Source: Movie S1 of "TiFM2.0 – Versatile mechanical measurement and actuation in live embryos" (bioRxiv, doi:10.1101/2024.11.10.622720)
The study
The authors build a tissue force microscope that inserts one or two soft cantilever probes vertically into live embryos, moves them under motor control and images the tissue from below, to measure and impose forces in chicken and zebrafish embryos.

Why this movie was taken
It tests local stretching of the presomitic mesoderm (PSM) in a chicken embryo at about stage HH11. Two probes (spring constant 0.2 N/m), inserted from the ventral side at the mediolateral centre of the PSM, are moved apart in steps along the anterior-posterior axis, held, then retrieved (at 5:02). Two unlabelled panels are stacked; from the legend's order the top is presumably anterior PSM (aPSM) and the bottom posterior PSM (pPSM). Anterior is left. The neural tube lies beside the stretched PSM. Images are wide-field greyscale; no marker is stated for this movie. Clock in mm:ss, 00:00 to 08:19. Scale bar 100 µm.

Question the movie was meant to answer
How does the tissue at each location, and its surroundings, respond during stretching, holding and after probe retrieval, and do the two locations differ?

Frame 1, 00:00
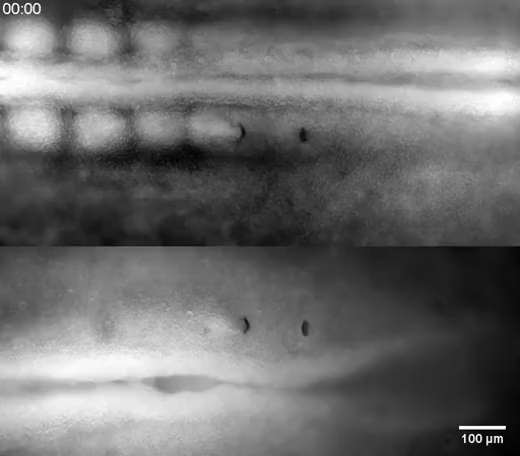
The chick embryo is building its trunk from head to tail. Mesenchymal cells enter the PSM posteriorly and, as they come to lie more anteriorly, pack together and epithelialise. In chick at this stage, a new somite pair separates about every 90 minutes, so little segmentation is expected within eight minutes. Work in other embryos, notably zebrafish, suggests that posterior PSM is more fluid and anterior PSM more solid-like. Cell contacts and fibronectin-rich matrix also couple the PSM to the neural tube, so a local pull could spread to its neighbours.

In the presumed aPSM panel, rounded somites separated by clefts flank the neural tube. The anterior probe touches the rear of the last, elongated block on its side, probably a somite still forming, while the posterior probe sits in unsegmented mesoderm. In the presumed pPSM panel, the mesoderm near the probes has no somite boundaries, and the midline gap beside it probably lies between neural folds that have not fully closed.

Both tissues appear to be at their starting configuration, with the probes roughly 130 µm apart and no obvious tear or distortion of the neural tube. Separating them will test whether the PSM stretches, flows or breaks, and whether it recoils on release.

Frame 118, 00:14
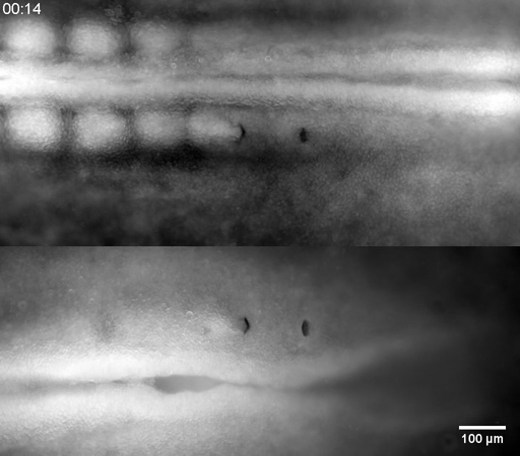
Neither the presumed aPSM nor the presumed pPSM responds visibly over these 14 seconds, because the probes have not yet measurably separated. The forming somite still abuts the anterior probe with its rear edge unchanged. The clefts, neural tube and posterior midline gap also keep their positions and outlines, and the finer cell texture that appears is only the image sharpening.

This gives a useful baseline. The mesoderm around the inserted probes shows no widening hole or continuing recoil, so any fast mechanical response to insertion was probably over before the movie began, or is too small to see here. Axis elongation and cell rearrangement in chick embryos typically play out over many minutes to hours, so they should contribute almost nothing in seconds. Rapid displacement that later starts with a probe step can therefore be attributed mainly to the imposed pull. The two regions cannot yet be compared mechanically.

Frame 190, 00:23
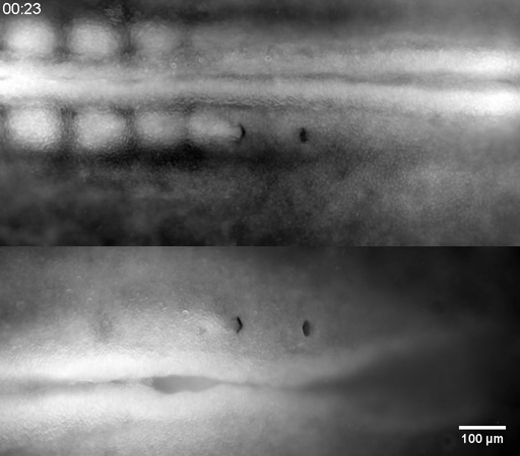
The presumed pPSM takes up its first imposed stretch, and its surroundings move with it. Within about a second of the last note, its anterior probe shifts roughly 15 µm toward the head while the posterior probe shifts only about 2 µm tailward, so probe separation rises by about 13%, from 126 to 143 µm. Mesoderm roughly 100 µm ahead of the anterior probe follows by about 9 µm, and the neighbouring midline gap slides forward by about 4 µm. This decay suggests the mesoderm ahead of the probe is mildly compressed, while lateral cell and matrix connections probably drag the neural folds along.

The stretched tissue also narrows. Level with the mid-span, the midline and the mesoderm on the lateral side each move 2–3 µm toward the line between the probes, so material is drawn in sideways as it lengthens.

Through 00:23 the shape holds, apart from about 1 µm of further separation and without recoil or tear. On this timescale the pPSM transmits force as a connected material, even if its cells can rearrange over longer times.

The presumed aPSM and its somites remain unmoved because their probes have not separated, so the regions cannot yet be compared.

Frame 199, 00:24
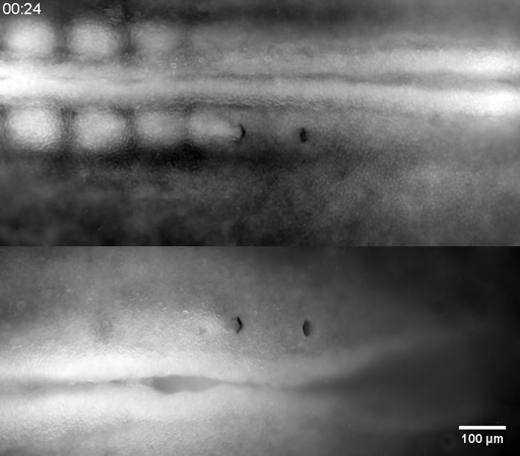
Neither tissue responds further in this second. The presumed pPSM keeps its first imposed stretch: its probes stay roughly 144 µm apart, and the adjacent mesoderm and the midline gap between the neural folds keep their shifted positions. One second is too short to separate an elastic hold from slow flow, since any yielding of contacts, cytoskeleton or matrix would move the probes by a small fraction of a micrometre.

The presumed aPSM is still at baseline, with its probes about 130 µm apart. The forming somite still meets the anterior probe with the same tapered rear end, and the cleft ahead of it and the neural tube edge beside it are unmoved. That stillness reflects the lack of an imposed pull so far and says nothing about whether the anterior tissue is stiffer, so the regional comparison must wait for its first step.

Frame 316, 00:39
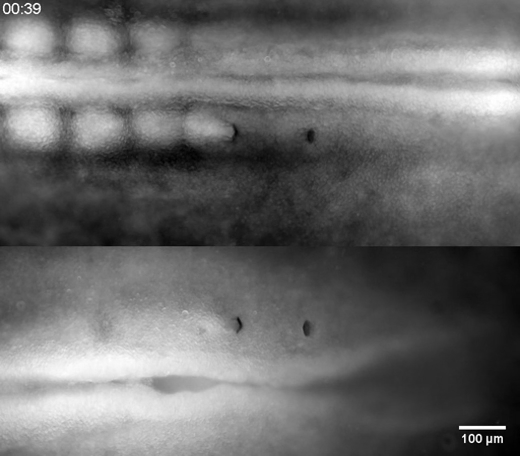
The presumed aPSM now takes its first imposed stretch, and the forming somite transmits the push forward. At 00:25, in less than a second, the probes separate from roughly 130 to 160 µm (about 25%), each moving some 15 µm. The forming somite moves headward with its probe, its front edge by about 9 µm. The three somites ahead follow by roughly 5, 3.5 and 2.5 µm, so the displacement fades gradually along the row. Compliant clefts and the somites' attachments to surrounding matrix probably absorb it.

The neural tube is coupled to this movement. Its near wall, beside the forming somite, is carried headward about 6 µm, its middle about 3 µm and the somites on the far side only 1–2 µm, a graded shear across the axis. A fibronectin matrix glues neural tube to paraxial mesoderm in zebrafish (PMC7108867) and may do so here. Between the probes, neural tube and lateral tissue each move 1–2 µm inward as the PSM narrows and darkens, perhaps from thinning.

The shape then holds to 00:39 without tearing, though the posterior probe creeps about 2 µm further tailward. The presumed pPSM keeps its earlier stretch. The larger aPSM separation does not show that it is softer, because the motor displacements and probe bending are not visible.

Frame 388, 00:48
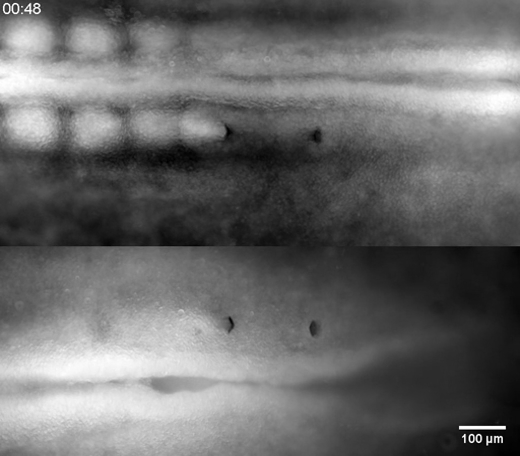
Both PSM regions take a further stretch and stay connected. The presumed pPSM yields first, at 00:40: its probes separate from about 145 to 174 µm, with both now moving. The first step's asymmetry was therefore not a lasting property of the tissue. Over the next seven seconds the posterior probe drifts another 3–4 µm tailward while the anterior one stays put, so the mesoderm behind it creeps if the motors are still. Mesoderm some 100 µm ahead of the anterior probe follows by about 7 µm, and the midline gap by only 1–2 µm, while the midline beside the probes is drawn toward the stretched side, about 6 µm in total.

The presumed aPSM steps only after 00:47, from about 162 to 194 µm. Its forming somite is pushed headward, the rear by about 17 µm and the front by 8–9 µm, so the block shortens and its rear tapers. Cells there are probably being compressed against the next somite, which moves some 6 µm. The nearby neural tube wall again follows by about 7 µm. Small dark wedges now point from both probes into the stretched mesoderm, perhaps where cells begin to part behind them.

Probe separations are now about 40% (pPSM) and 50% (aPSM) above their starting values, yet mid-span mesoderm has lengthened by a similar 25% in each. No clear regional difference is visible, and the force is unknown.

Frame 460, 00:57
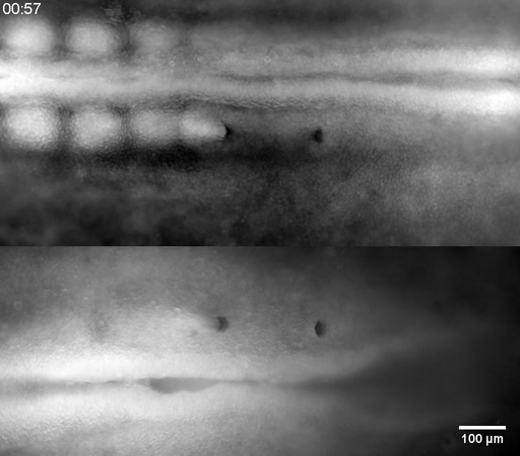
The presumed pPSM holds its second stretch, with well under a micrometre of drift, then takes a third step by 00:57. Its probes separate from about 178 to 209 µm, roughly 65% above the starting distance, the anterior one moving some 19 µm headward and the posterior one some 12 µm tailward. Mesoderm about 100 µm ahead of the anterior probe follows by roughly 8–9 µm, whereas the midline gap between the neural folds moves forward by no more than 2–3 µm. The PSM is therefore shearing past the neural folds along the axis, probably by straining the contacts and matrix between them. Sideways, the coupling is stronger: the midline level with the probes is pulled further toward them, about 11 µm from its start, and the gap ahead of it narrows.

The anterior probe and the mesoderm just ahead of it blur while nearby cell texture stays sharp, most likely because they are moving during the exposure. No tear opens between the probes.

The presumed aPSM keeps its second stretch, with 2–3 µm of creep at the posterior probe, and its forming somite stays shortened and tapered. Neither region has visibly failed, but the pPSM is now one step ahead, so the larger separation is not evidence of a softer tissue.

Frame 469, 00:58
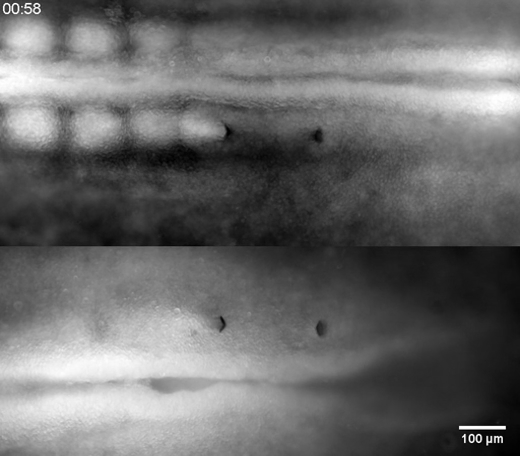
The presumed pPSM finishes its third imposed stretch and settles without failing. The posterior probe moves about 3 µm further tailward, leaving the pair roughly 211 µm apart, while mesoderm ahead of the anterior probe and the midline gap between the neural folds hold the positions reached at 00:57. The tissue does not spring back in the second after the step. Its last few micrometres of give, at the posterior probe only, could be the end of the imposed movement or the first rapid yielding of contacts, cytoskeleton and matrix.

The anterior probe and the cells ahead of it are sharp again. Cell texture stays continuous around the probe, and no gap opens between the probes.

The presumed aPSM is unchanged, still holding its second stretch with the forming somite shortened and tapered, so the regions remain one step apart.

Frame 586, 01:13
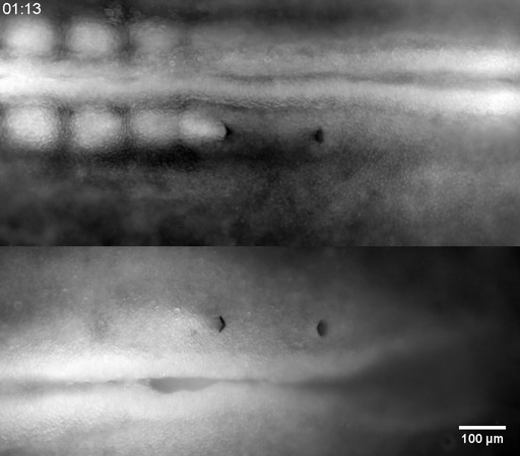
Both PSM regions hold their imposed stretch for these 15 seconds while creeping slightly. The presumed pPSM lengthens from about 211 to 214 µm between its probes and the presumed aPSM from about 197 to 199 µm. Most of this is the posterior probe drifting 1–2 µm tailward in each panel, with the forming somite still shortened and tapered and the midline gap in place. Neither tissue tears or recoils.

If the motors are stationary, this drift reports stress relaxation: as tissue softens, the bent cantilevers straighten and carry the probes outward. At 0.2 N/m, 2 µm would mean a force drop of about 0.4 µN per probe, as contacts, cytoskeleton and matrix yield. The response over seconds is therefore mainly elastic with a slow viscous part. The regions still cannot be ranked because their imposed steps differ and tissue force is unknown.

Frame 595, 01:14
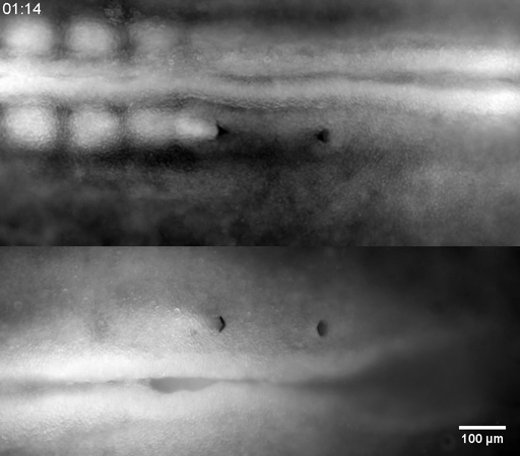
The presumed aPSM takes its third imposed stretch, and the forming somite is again driven headward. The probes separate from about 199 to 229 µm, roughly 75–80% above the starting distance; the anterior one moves about 18 µm and the posterior one about 12 µm. The forming somite's rear follows its probe, but its front advances only about 10 µm, so the block shortens further. The next somite shifts by perhaps 7 µm and the older ones progressively less, 4–5 and 3 µm. The push grows larger along the somite row, probably because already compressed blocks and clefts have less slack. The neural tube wall beside the forming somite is dragged about 8 µm with it, and the tube now bows several micrometres toward the stretched PSM between the probes.

The dark wedges, already present as small notches, enlarge at both probes, pointing into the stretched mesoderm. Cells may be pulling away behind the probes, opening local gaps, though a tilted probe face could look similar. The mesoderm between them shows no through-going tear. The presumed pPSM is unchanged, and both regions are now at similar separations.

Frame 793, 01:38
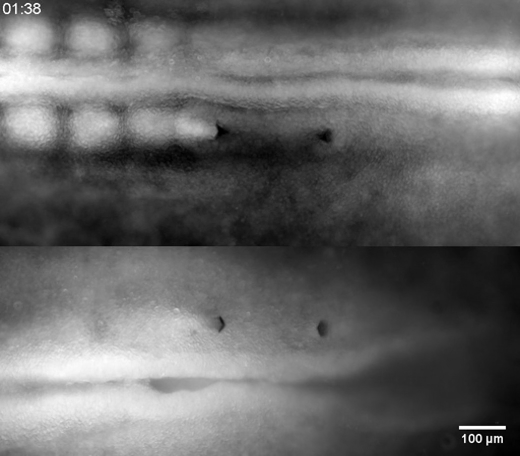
The presumed aPSM keeps its third stretch but creeps as it holds. The posterior probe drifts another 6 µm or so tailward, about 4 µm by 01:20 and the rest ever more slowly to 01:38, bringing the separation from roughly 229 to 236 µm (about 80% above the start). The anterior probe, braced against the forming somite, moves less than 1 µm. If the motors are still, the unsegmented mesoderm behind the posterior probe is yielding more than the somite row ahead of the anterior one, perhaps because its cells are less tightly packed, and the force on that probe has fallen by about 1 µN.

The wedge at the posterior probe travels with it and lengthens little, so the parting of cells happens mainly during the imposed step. Neither wedge then visibly spreads, and remaining contacts and matrix probably contain any local gap. The forming somite stays compressed.

The presumed pPSM holds its third stretch with about 2–3 µm of drift and shows no comparable wedges at a slightly smaller separation. This hints that the aPSM separates locally while the pPSM deforms more continuously, but different contrast and probe placement could also explain it.

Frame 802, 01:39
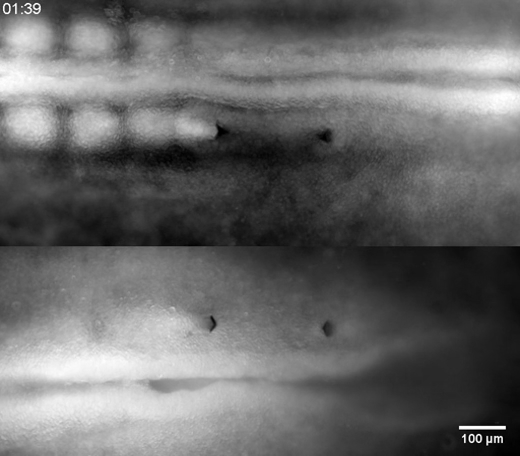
The presumed pPSM takes its fourth imposed stretch and still deforms as connected tissue. Its probes separate from about 217 to 247 µm, nearly double the starting distance, the anterior one moving about 18 µm headward and the posterior one about 12 µm tailward.

The mesoderm between the probes shares the stretch unevenly. Cells about 50 µm behind the anterior probe move only about 6 µm headward, so tissue nearer that probe lengthens proportionally more than tissue farther back. Contacts there are probably strained most. No dark wedge opens, and the mid-span has now lengthened by more than half, which fits the tentative contrast with the aPSM.

Mesoderm ahead follows by about 9–12 µm, while the midline gap slides forward only 1–3 µm, again implying shear past the neural folds. The midline level with the probes is instead drawn sideways, now some 13 µm toward the stretched side, as the lengthening PSM narrows. The presumed aPSM still holds its third stretch unchanged.

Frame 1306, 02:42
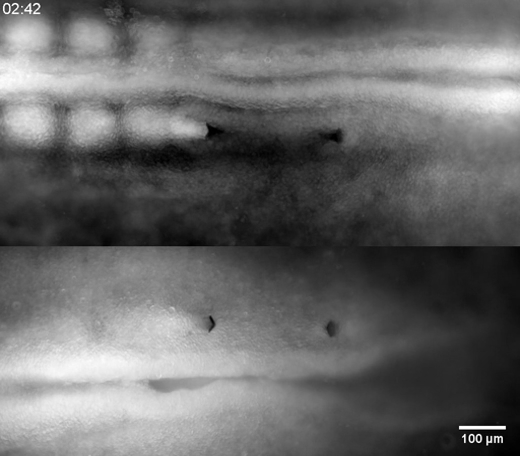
The presumed aPSM takes its fourth stretch by 01:41, and much of it goes into local separation behind its probes. Probe separation rises from about 236 to 272 µm (slightly more than twice the start), yet tissue between the dark wedge tips lengthens by only about 13 µm in this step. Wedge growth accounts for most of the increase, strengthening the case that cells are parting behind the probes. The forming somite's rear moves headward about 19 µm and its front roughly 15 µm, so its cells are squeezed against the next somite, and their boundary becomes indistinct. The neural tube bows clearly toward the stretched side, by more than 10 µm relative to the levels just ahead and behind, probably drawn in as the PSM narrows.

Both regions then creep as they hold, more at the posterior probe than the anterior. The presumed pPSM goes from about 247 to 257 µm, mostly within half a minute, then nearly stops, and shows no wedges. The presumed aPSM goes from about 272 to 280 µm and is still slowing at 02:42. If the motors are still, force on each posterior probe has fallen by 1 µN or more as contacts, cytoskeleton and matrix relax. Beside the pPSM, the midline continues to bend toward the probes, and its gap has narrowed by about a fifth since the start.

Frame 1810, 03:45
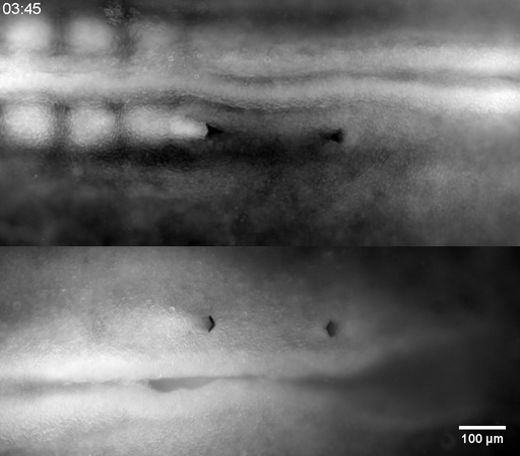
Both PSM regions stay stretched for another minute, and only the presumed aPSM still creeps measurably. Its probe separation grows by almost 2 µm, to about 282 µm, nearly all of it at the posterior probe, while the presumed pPSM stays near 258 µm to within about 1 µm. The wedges behind the aPSM probes do not spread, so the intact mesoderm ahead of their tips probably still carries tension below what would extend the separation. The forming somite stays squeezed and the neural tube keeps its bow.

In the pPSM, fine arcs in the cell texture persist ahead of the anterior probe, perhaps compressed cells or a buckled surface layer. The midline beside it keeps bending slowly, another 2 µm toward the stretched side, although the probes are almost still.

Two minutes into the hold, both regions behave as viscoelastic solids that approach a limit rather than flowing on. The presumed pPSM reaching its limit first is not what greater posterior fluidity alone would predict, but probe placement and step history differ. Steady shape does not show whether the deformation is elastic or already partly permanent; recoil after probe retrieval should help separate these.

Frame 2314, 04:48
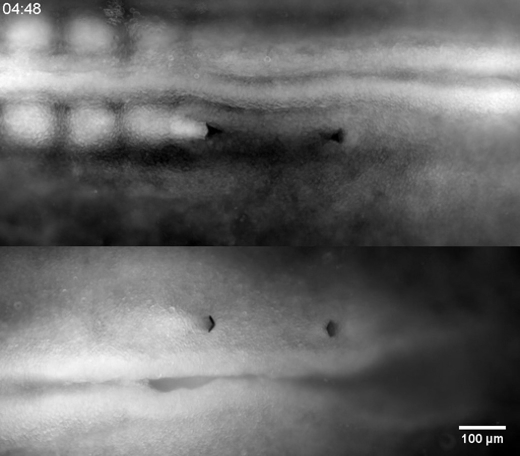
Both PSM regions keep their imposed shapes for another minute, taking the hold to just over three minutes. The presumed aPSM still creeps by about 1 µm, to roughly 283 µm, whereas the presumed pPSM shows no measurable change near 258 µm. The aPSM wedges do not spread, its forming somite stays squeezed and the neural tube keeps its bow. In the pPSM, the texture arcs ahead of the anterior probe persist, and the midline bends about 2 µm further, to some 22 µm from its start.

Since the last step each posterior probe has drifted outward by several micrometres, about 9 µm in the aPSM. With still motors that means a fall of up to nearly 2 µN, so contacts, cytoskeleton and matrix have probably remodelled. The persistent wedges show no clear resealing while the probes hold them open. Retrieval will be the better test: prompt recoil would reveal stored elastic stress, while shape that remains would point to remodelling or local damage.

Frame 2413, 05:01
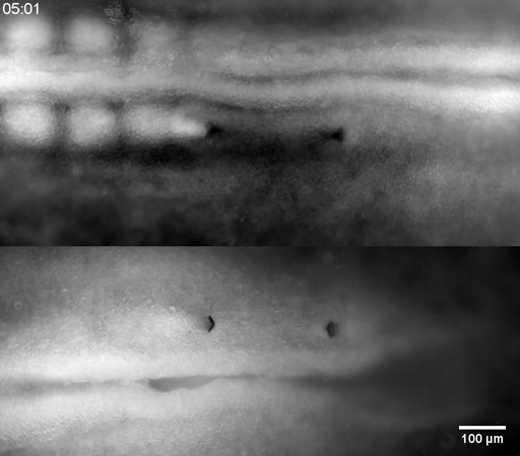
Both PSM regions hold their stretch until about 04:59, with no measurable further creep in these last seconds. The presumed pPSM is still unchanged at 05:01, with its probes about 258 µm apart, the neighbouring gap in place and the midline beside the probes still drawn some 22 µm toward them.

In the presumed aPSM, the wedges lose their sharp edges between 04:59 and 05:01, but the probes stay about 283 µm apart and the forming somite remains squeezed headward. Texture in the neural tube and older somites softens too, so this is a shift in focus rather than resealing of the wedges. Retrieval is listed for 05:02, so the withdrawing probes may be starting to drag the tissue vertically, though a stage or focus adjustment would look the same.

Neither region has recoiled along its axis yet, and the neural tube keeps its bow. The elastic stress that remains in contacts, cytoskeleton and matrix is apparently still balanced by the probes.

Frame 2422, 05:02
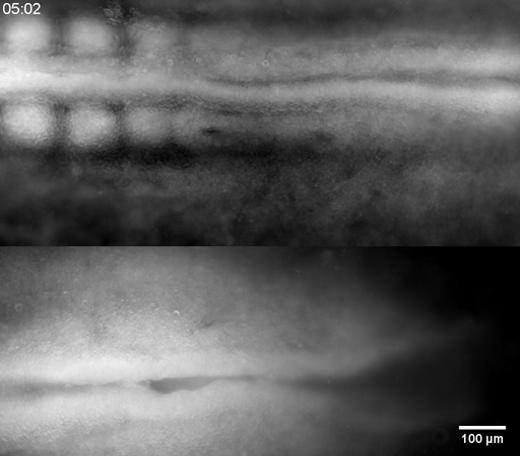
The load comes off both PSM regions as the probes are withdrawn, and neither snaps fully back. In the presumed aPSM, mesoderm tailward of the posterior probe jumps some 10–15 µm headward and the forming somite's front edges a few micrometres tailward, prompt elastic recoil from both ends. The forming somite loses its bright, squeezed rear, so compressed cells have probably relaxed, although changed focus and lighting contribute. A narrow dark slit remains near the anterior probe site, and the posterior wedge becomes a diffuse patch about 20 µm further headward. The slit persisting without a probe strengthens the case for a real local separation. The older somites hardly move, and the neural tube keeps its bow.

In the presumed pPSM, tissue on either side also shifts inward by several micrometres. No open hole is resolved at either probe site, only a faint oblique crease near the anterior one, but the view is too blurred to say that the posterior site has closed. The midline gap stays within a few micrometres, so the bent neural folds show little rebound. Without the probes as markers, total recoil can only be estimated from these marks.

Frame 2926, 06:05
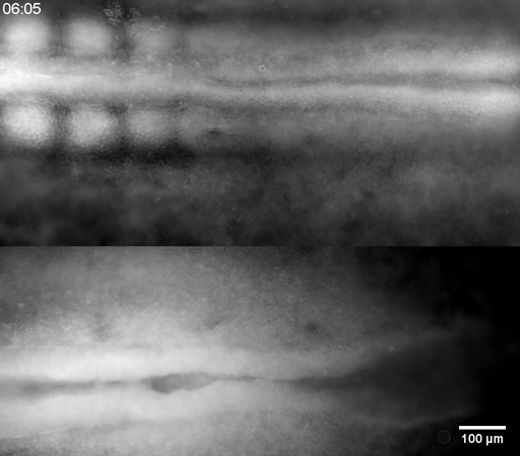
Both PSM regions recoil partly after unloading, quickly at first and then more slowly, as expected for viscoelastic tissue. In the presumed aPSM, the tissue at the posterior probe site moves about 20 µm headward while the anterior slit moves only 2–3 µm tailward and fades. The marks draw together from roughly 240 to 219 µm, about 60% of that by 05:25, and are still approaching at 06:05. Fading may mean the slit's walls are relaxing together, though focus contributes. The boundary ahead of the forming somite is distinct again by 05:14. The neural tube's bow flattens, supporting the idea that the stretched PSM was drawing it sideways, and the tube tailward of the probe site also slides headward by some 15 µm, so it had been stretched too.

In the presumed pPSM, a small dark spot becomes visible near the posterior probe site at about 05:08 as the view sharpens. It moves some 20 µm headward and the anterior crease about 11 µm tailward, closing the marks from roughly 240 to 207 µm. The midline gap widens again, but the midline beside the probe sites stays bent. Recoil is thus faster and more symmetrical posteriorly, while the anterior somite side hardly gives way.

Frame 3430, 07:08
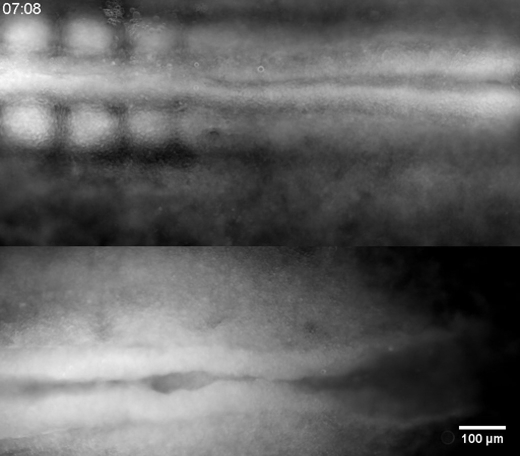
Both PSM regions are still recoiling, though slowly. In the presumed pPSM, the anterior crease and posterior spot approach by another 5–6 µm, to roughly 202 µm, and the rate is falling. In the presumed aPSM, the tissue at the two probe sites approaches by about 5 µm, to roughly 214 µm. There the somites stay put while the mesoderm and the neural tube tailward of the probe sites slide headward together, so the late recovery belongs to the whole axis and not to the PSM alone. The midline gap beside the pPSM widens a little more, while the midline beside its probe sites remains bent.

The anterior slit in the aPSM becomes fainter and rounder and the pPSM spot fades gradually. Cells may be slowly closing or filling both local gaps, but a small focus drift could do the same, and neither site has clearly healed.

The marks remain much farther apart than the original 130 µm probe spacing, which fits lasting rearrangement or damage in both regions. They may not sit exactly where the probes did, however, so this spacing is not a direct measure of permanent strain.

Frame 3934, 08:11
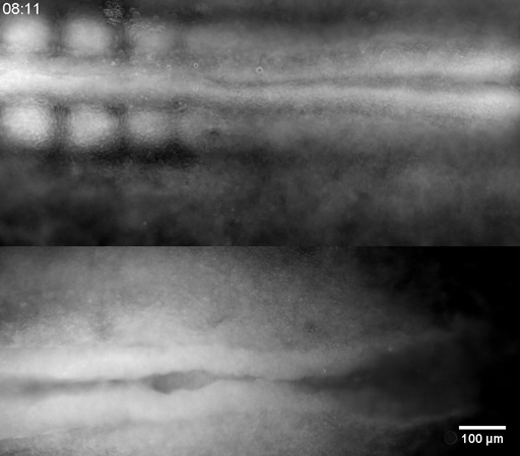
The two PSM regions now differ in how far they have settled. The presumed pPSM has nearly stopped recoiling: over this minute its crease and spot approach by only about 2 µm, to roughly 200 µm. The presumed aPSM continues at 4–5 µm per minute, to roughly 209 µm, because mesoderm and neural tube tailward of the probe sites keep sliding headward while the somites and the slit behind the forming somite hold still. The slow part anteriorly may be the whole axis relaxing rather than a property of the aPSM alone, and slow drift of the embryo could contribute.

The slit and spot remain faintly visible, with no clear closure, so wound healing is not yet evident. The midline gap beside the pPSM widens slightly further, now beyond its starting width, while the midline beside its probe sites stays bent about 20 µm toward the stretched side.

The fast elastic recoil seems spent. What is left probably combines cell rearrangement, yielded contacts or matrix, and local damage, some of which could still recover. The aPSM opened more obvious wedges under load, but the pPSM's lasting spot weakens any claim that it stretched without local damage, and these frames give no basis for ranking their stiffness.

